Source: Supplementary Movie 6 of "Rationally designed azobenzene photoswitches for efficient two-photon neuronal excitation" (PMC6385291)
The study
The authors design light-switchable glutamate ligands that attach to a cysteine engineered into the glutamate receptor GluK2 (GluK2-L439C, called LiGluR), and test them in cultured cells, brain slices and living C. elegans under one-photon and two-photon light.

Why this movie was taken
It is the one-photon test in the living worm. Touch receptor neurons co-express LiGluR-mCherry and the calcium sensor GCaMP6s (brighter when calcium rises) in a lite-1 mutant strain; the paper images posterior (PLM) neurons. The ligand MAG2P_F-slow, with Concanavalin A to limit receptor desensitisation, was injected into the body cavity about 4 h earlier. Light at 405 nm, meant to open the channel, and at 514 nm, meant to close it, was each applied four times. One panel, single focal plane, confocal, GCaMP6s excited at 488 nm; the display appears false-coloured by intensity (dark blue low, white high; colour scale not stated). Imaging interval 660 ms, though the spacing of the file's frames is not certain. No clock or scale bar is seen in the two frames checked.

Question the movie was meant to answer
Does GCaMP6s fluorescence in the neuron change over the light protocol, and if so, when and where?

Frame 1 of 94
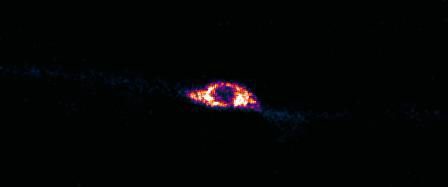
This is a touch receptor neuron, probably a PLM cell, in a living worm: a spindle-shaped soma that tapers into a thin neurite at each end. From other work, these neurons sense gentle touch through MEC-4-containing sodium channels, whose current depolarises the cell and lets calcium in through voltage-gated channels. The experiment bypasses touch. The ligand tethered to LiGluR should bend under 405 nm light so that its glutamate reaches the binding site, opening a cation channel; 514 nm light should straighten it and withdraw the glutamate. GCaMP6s would then report calcium entering through LiGluR itself and through channels recruited by depolarisation. Because lite-1 is mutated, the worm's main response to short-wavelength light should be largely absent.

For now the neuron gives a starting level, presumably before the first 405 nm pulse. GCaMP6s fills the cytoplasm around a much dimmer oval, most likely the nucleus, from which the sensor is largely excluded. The brightest cytoplasm lies at the two ends of the nucleus, where the soma is probably thicker in this plane, while the thin neurites are barely detectable. One frame cannot separate calcium from sensor amount, so the bright soma need not mean an active cell. Its brightest patches are already near the top of the display, which could hide part of a rise there.

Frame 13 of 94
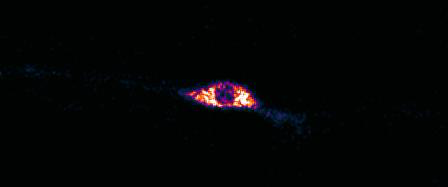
The neuron holds a steady calcium level over this stretch, roughly 8 s if the file keeps the 660 ms interval. GCaMP6s in the soma flickers from frame to frame without a sustained rise or fall, and the nucleus and both neurites stay dim. By the end, the thin cytoplasm over one side of the nucleus looks dimmer while the two ends stay bright. A real calcium drop should probably spread through so small a soma, so a slight shift of the cell relative to the focal plane is more likely.

This fits a resting cell in which calcium leak and extrusion balance, with most LiGluR closed: the tethered ligand is presumably still in its straight form, and 488 nm imaging light is not visibly driving the cell. No pulse is marked, however, so a flat trace alone cannot show that 405 nm light has not yet been given. It does provide a stable baseline, with clipping in the brightest patches still a limit.

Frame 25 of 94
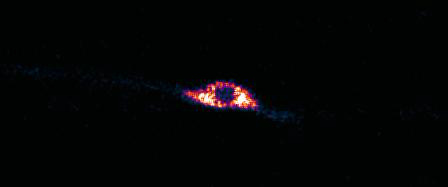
The neuron leaves its resting signal briefly and returns, about 16 s into the record if the 660 ms spacing holds. GCaMP6s climbs over about 4 s at both ends of the soma and along the rim of the nucleus, and the share of the soma at the top of the display roughly doubles. That exceeds the earlier flicker. It then falls back within one frame, while the farther neurites barely follow. The slow climb suits a small spontaneous calcium entry, but GCaMP6s releases calcium too slowly for so sharp an end, so a slight movement of the soma through the focal plane probably shapes at least the fall.

LiGluR opening should look different. With regular tethered ligands of this family, the bent form lasts tens of minutes in the dark, and light above 480 nm is needed to reset it (PMC4735401), so a "slow" ligand should hold cation entry up across many frames. The 488 nm imaging light may itself favour the straight form, which would help keep most receptors closed here.

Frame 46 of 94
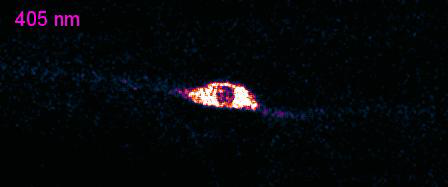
The neuron is probably loading with calcium under 405 nm light, but the first 405 nm frame cannot prove it. GCaMP6s rests for the whole interval until that label appears, at about 30 s. Then soma, nuclear area and both neurites brighten together between two successive frames, with the clipped share of the soma going from about a tenth to nearly half. This fits bent ligand opening LiGluR, with cations depolarising the cell and voltage-gated channels adding calcium.

So complete a step in one 660 ms frame is fast for this slow sensor, and the worm's tissue beside the neuron brightens in the same frame, where there should be no sensor. Violet-excited autofluorescence, stray light or a change in imaging settings could each lift everything at once. In other work, GCaMP excited at 405 nm also fluoresces nearly independently of calcium (PMC10939905), which could brighten the cell without entry. The soma gains far more than its surroundings, but clipping hides how much. What the tissue and the cell do once 405 nm stops should help separate these readings.

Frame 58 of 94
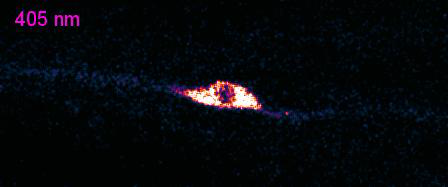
The neuron keeps a raised signal while the 405 nm label stays on, about 8 s so far, but not as a flat plateau. GCaMP6s in the soma holds for roughly 3 s, sags for about 2 s so that the clipped share falls from about half to a quarter, then climbs most of the way back. This sag is far larger than the resting flicker. One neurite also gains slowly relative to its surroundings; the other does so only slightly.

Bent, tethered ligand should keep LiGluR admitting cations while pumps and exchangers remove calcium. Partial desensitisation escaping Concanavalin A could produce the sag, and renewed depolarisation the recovery. The tissue around the neuron keeps brightening slightly, so weaker light is an unlikely cause, but the soma jitters along its axis and a focus shift remains possible.

The recording is also noisier at equal brightness than before the label, in tissue and neurites as well as soma. Imaging settings therefore probably changed with the light, and the step above rest is not a pure measure of calcium; changes within this stretch are safer to read.

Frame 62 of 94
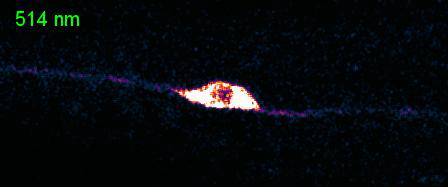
The neuron brightens rather than dims when 514 nm replaces 405 nm. GCaMP6s in the soma first dips for a single frame, partly recovers, then leaps in the first 514 nm frame until about 70% of the soma is at the top of the display. The nuclear area and both neurites brighten with it. Receptor closure should do the opposite: straightened ligand withdraws its glutamate, and pumps then remove calcium over seconds.

Three causes remain open: 514 nm light exciting GCaMP6s alongside 488 nm, a real calcium rise, or the worm bringing the cell into better focus. The soma slides slightly along its axis and the neurites look crisper, which favours focus as a part of it. In the companion two-photon movie, in what looks like the same neuron, the switch to 514 nm brings no such leap, although 780 nm light stops at that moment too.

The surrounding tissue neither brightens nor dims when the 405 nm label ends. Its extra signal is therefore not simply fluorescence excited by 405 nm light, which supports a lasting change in imaging over violet autofluorescence.

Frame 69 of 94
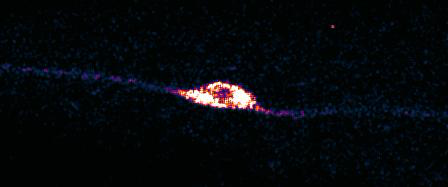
The neuron is probably starting to clear calcium under 514 nm light, but only in part. Over about 4.6 s (at 660 ms per frame), GCaMP6s in the soma falls from about 70% clipped to a little under half, with the rim around the nucleus turning patchy. The neurites lag: both keep brightening for the first 1 to 2 s, then one loses part of its gain and the other dips slightly. This is what receptor closure could give, with straightened ligand stopping cation entry, pumps and exchangers lowering calcium and the sensor letting go of it slowly. A focus shift could also cause so small a fall, since the soma slid slightly early in this stretch. In the companion two-photon movie the same light brings a clearer fall, losing about half of the earlier gain in a similar time.

When the 514 nm label disappears, neither soma nor neurites drop abruptly, so 514 nm excitation of GCaMP6s adds little to the signal unless label and laser are out of step. Soma and neurites remain brighter than in the starting frames, but so does the surrounding tissue, so that comparison cannot show whether calcium is still above rest.

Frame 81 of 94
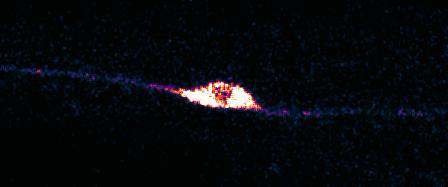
The neuron keeps clearing calcium for about 4 s after the 514 nm label disappears, then probably loads again with no light label shown. GCaMP6s in the soma first fades to a patchy pattern, with the clipped share falling from about half to under a third, as expected if pumps and exchangers are working against closed LiGluR. It then recovers slightly, holds for about 2 s, and jumps mostly within one frame, until about two thirds of the soma is clipped. The nuclear area and the neurite at one end gain too; the other neurite hardly changes.

This recovery argues against bleaching as the cause of the earlier fall. The surrounding tissue stays at its raised level without a step, so a new change in imaging is unlikely. It cannot exclude an unmarked 405 nm pulse, because it did not fall when the first one ended. Residual bent ligand, spontaneous depolarisation or touch-channel activation could admit calcium, and a focus shift could mimic it. In the companion movie, what looks like the same neuron also brightens for about 8 s before any stimulation. In other work, touch neuron activity increased with crawling, while the soma was quiet in fully immobilised worms (PMC13518797). Brightening here cannot be credited to light alone.

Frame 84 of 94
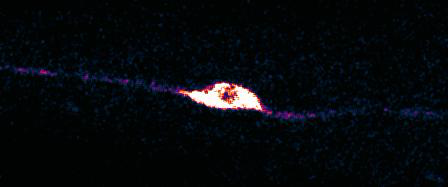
The neuron keeps its high calcium signal for about another 2 s with no light label shown, and may still be gaining slightly. GCaMP6s clips over more of the cytoplasm, including the rim around the nucleus and the taper at one end, and the dim nuclear area looks smaller. The nucleus is unlikely to be shrinking. Brighter cytoplasm above and below it, or a different focal plane, would narrow the dark area in the same way.

The worm is also moving a little: the soma slides along the neurite axis and the neurite beyond one end changes its curve. That makes a focus shift more plausible, but it also suits calcium entry through touch channels, since body movement can strain these neurons. The neurite stumps brighten together for one frame and fall back in the next, so they give no clear sign of a lasting cell-wide rise. Clipping hides whether soma calcium is still climbing or has levelled off.

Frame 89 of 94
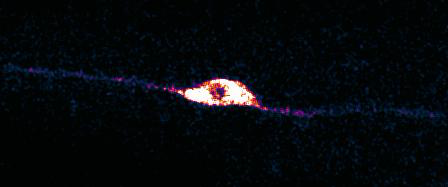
The neuron holds a high calcium signal for another 3 s or so with no light label shown, and probably begins to lose a little of it. GCaMP6s gains for one more frame, then the clipped share of the soma eases from about four fifths to under two thirds, and one neurite fades by about a quarter on the display. Extrusion may be slightly outpacing entry, though clipping blurs so small a drift.

In the last frame the soma has slid along the neurite axis, one taper looks blunter and the opposite end has dimmed. A calcium change should not reshape the cell, so the worm probably moved and brought a different slice of the soma into focus, which could explain part of the loss.

About 13 s after the 514 nm label vanished, the signal is still above its level just before the unlabelled rise. Fully closed LiGluR should have let pumps bring calcium down by now, so residual open receptors or another entry route remain possible. Movement and clipping prevent a choice between them.

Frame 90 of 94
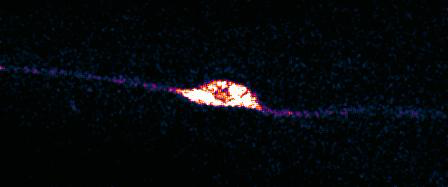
The neuron shows no clear change in calcium over this single step, about 0.66 s if the interval holds, and no light label is shown. GCaMP6s still clips through most of the soma cytoplasm, so the raised level of the last notes persists. The small differences point in opposite directions: the dark core of the nuclear area partly fills in, the cytoplasm along one side of it turns patchier, and the neurites change little.

A calcium change should move neighbouring parts of so small a soma the same way, and GCaMP6s releases calcium too slowly for a sharp local drop in one frame. The soma also slides partly back along its axis, so the worm more likely shifted slightly and brought more cytoplasm above or below the nucleus into the plane; noise could add to this. The step therefore does not show whether entry through LiGluR or another route is sustaining the signal.

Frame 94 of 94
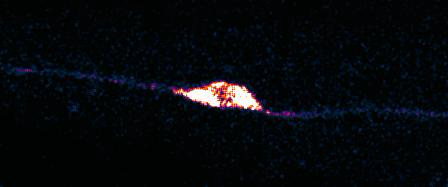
The neuron ends the recording with its calcium signal still raised and no clear trend over the last 2.6 s or so, with no light label shown. GCaMP6s clips through most of the soma cytoplasm. The partial filling of the nuclear area at the last note reverses in the next frame and partly returns, and the neurites flicker without a common direction. That fits noise or slight movement better than a local calcium change.

Over the whole movie, GCaMP6s steps up with 405 nm, as LiGluR opening predicts, but the surrounding tissue and the noise step up in the same frame and never return, so part of that gain is probably not calcium. The signal jumps at the switch to 514 nm, then falls slowly and partly, as closure and extrusion could explain. The later unlabelled rise occurs without any step in the tissue, so imaging did not cause it. It ends the record above the level of the 514 nm fall, and a clean return to rest is not shown. Only one labelled cycle of the four described appears in the file; repeated cycles would better separate receptor gating from movement, spontaneous activity and direct effects of light on the sensor.

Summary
A touch receptor neuron, probably PLM, reports cytoplasmic calcium through GCaMP6s. Its engineered receptor, LiGluR, should open when 405 nm light bends the tethered ligand and close when 514 nm straightens it. Open receptors admit cations, and depolarisation probably recruits voltage-gated calcium channels; pumps and exchangers then clear calcium.

At 660 ms per frame, the neuron rested for about 30 s (frames 1 to 45), apart from a small rise between about 9 and 14 s. Soma and neurites brightened within one frame when the 405 nm label appeared (frame 46). Over the next 10.6 s the soma sagged and recovered. At the switch to 514 nm (frame 62, about 40 s) soma and neurites brightened again, then the soma dimmed slowly to about 49 s, including after the label vanished (frame 69). It rose again with no label, chiefly at frame 79 (about 52 s), peaked near frame 85 and stayed high to the end (about 61 s).

The surrounding tissue also brightened at frame 46 and stayed raised to the end, and noise at equal brightness rose with it. Imaging settings probably changed there, so part of the lasting gain over the start is not calcium.

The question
Yes, GCaMP6s fluorescence changes, but the movie answers only partly. The first rise coincides exactly with 405 nm in soma and neurites, and the soma gains far more than its surroundings, which fits LiGluR opening. Its size cannot be trusted, because tissue and noise step in the same frame, the soma clips, and 405 nm can excite GCaMP directly.

Changes after frame 46 share the same noise and a nearly steady tissue level, so they are safer to compare. Among these, closure by 514 nm is weakly supported: the signal first jumps, then the clipped share of the soma falls from about 70% to 30% by frame 75, then rises unprompted. In the companion two-photon movie of what looks like the same neuron, 514 nm brings a clearer fall, without such a jump. Only one labelled cycle of the four described is in the file, so repeatability cannot be judged.

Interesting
First, the soma brightens between about 49 and 53 s without a label or a step in the tissue. In the companion movie the neuron also brightens before any stimulation, so spontaneous or movement-driven entry is plausible, as is leftover bent ligand; an unmarked 405 nm pulse is not excluded. I am fairly sure of the brightening, but not of its cause. Worms without ligand, mec-4 mutants and a calcium-insensitive reference marker would help.

Second, the signal of both neurites above their surroundings nearly doubles at the switch to 514 nm. They are not clipped, so they should be better reporters than the soma. Because they do not dim when the 514 nm label ends, direct excitation is an unlikely cause; calcium or refocusing remains. Confidence is moderate for the gain and low for its cause. Unclipped volume imaging with 514 nm alone, in worms lacking LiGluR, would test this.

Third, the 488 nm imaging light may work against the switch. With regular ligands of this family, light above 480 nm closes LiGluR (PMC4735401), so imaging could reset some receptors between pulses. Whether this ligand behaves alike is not shown here; comparing decay after 405 nm with sparse and continuous 488 nm scanning would decide.

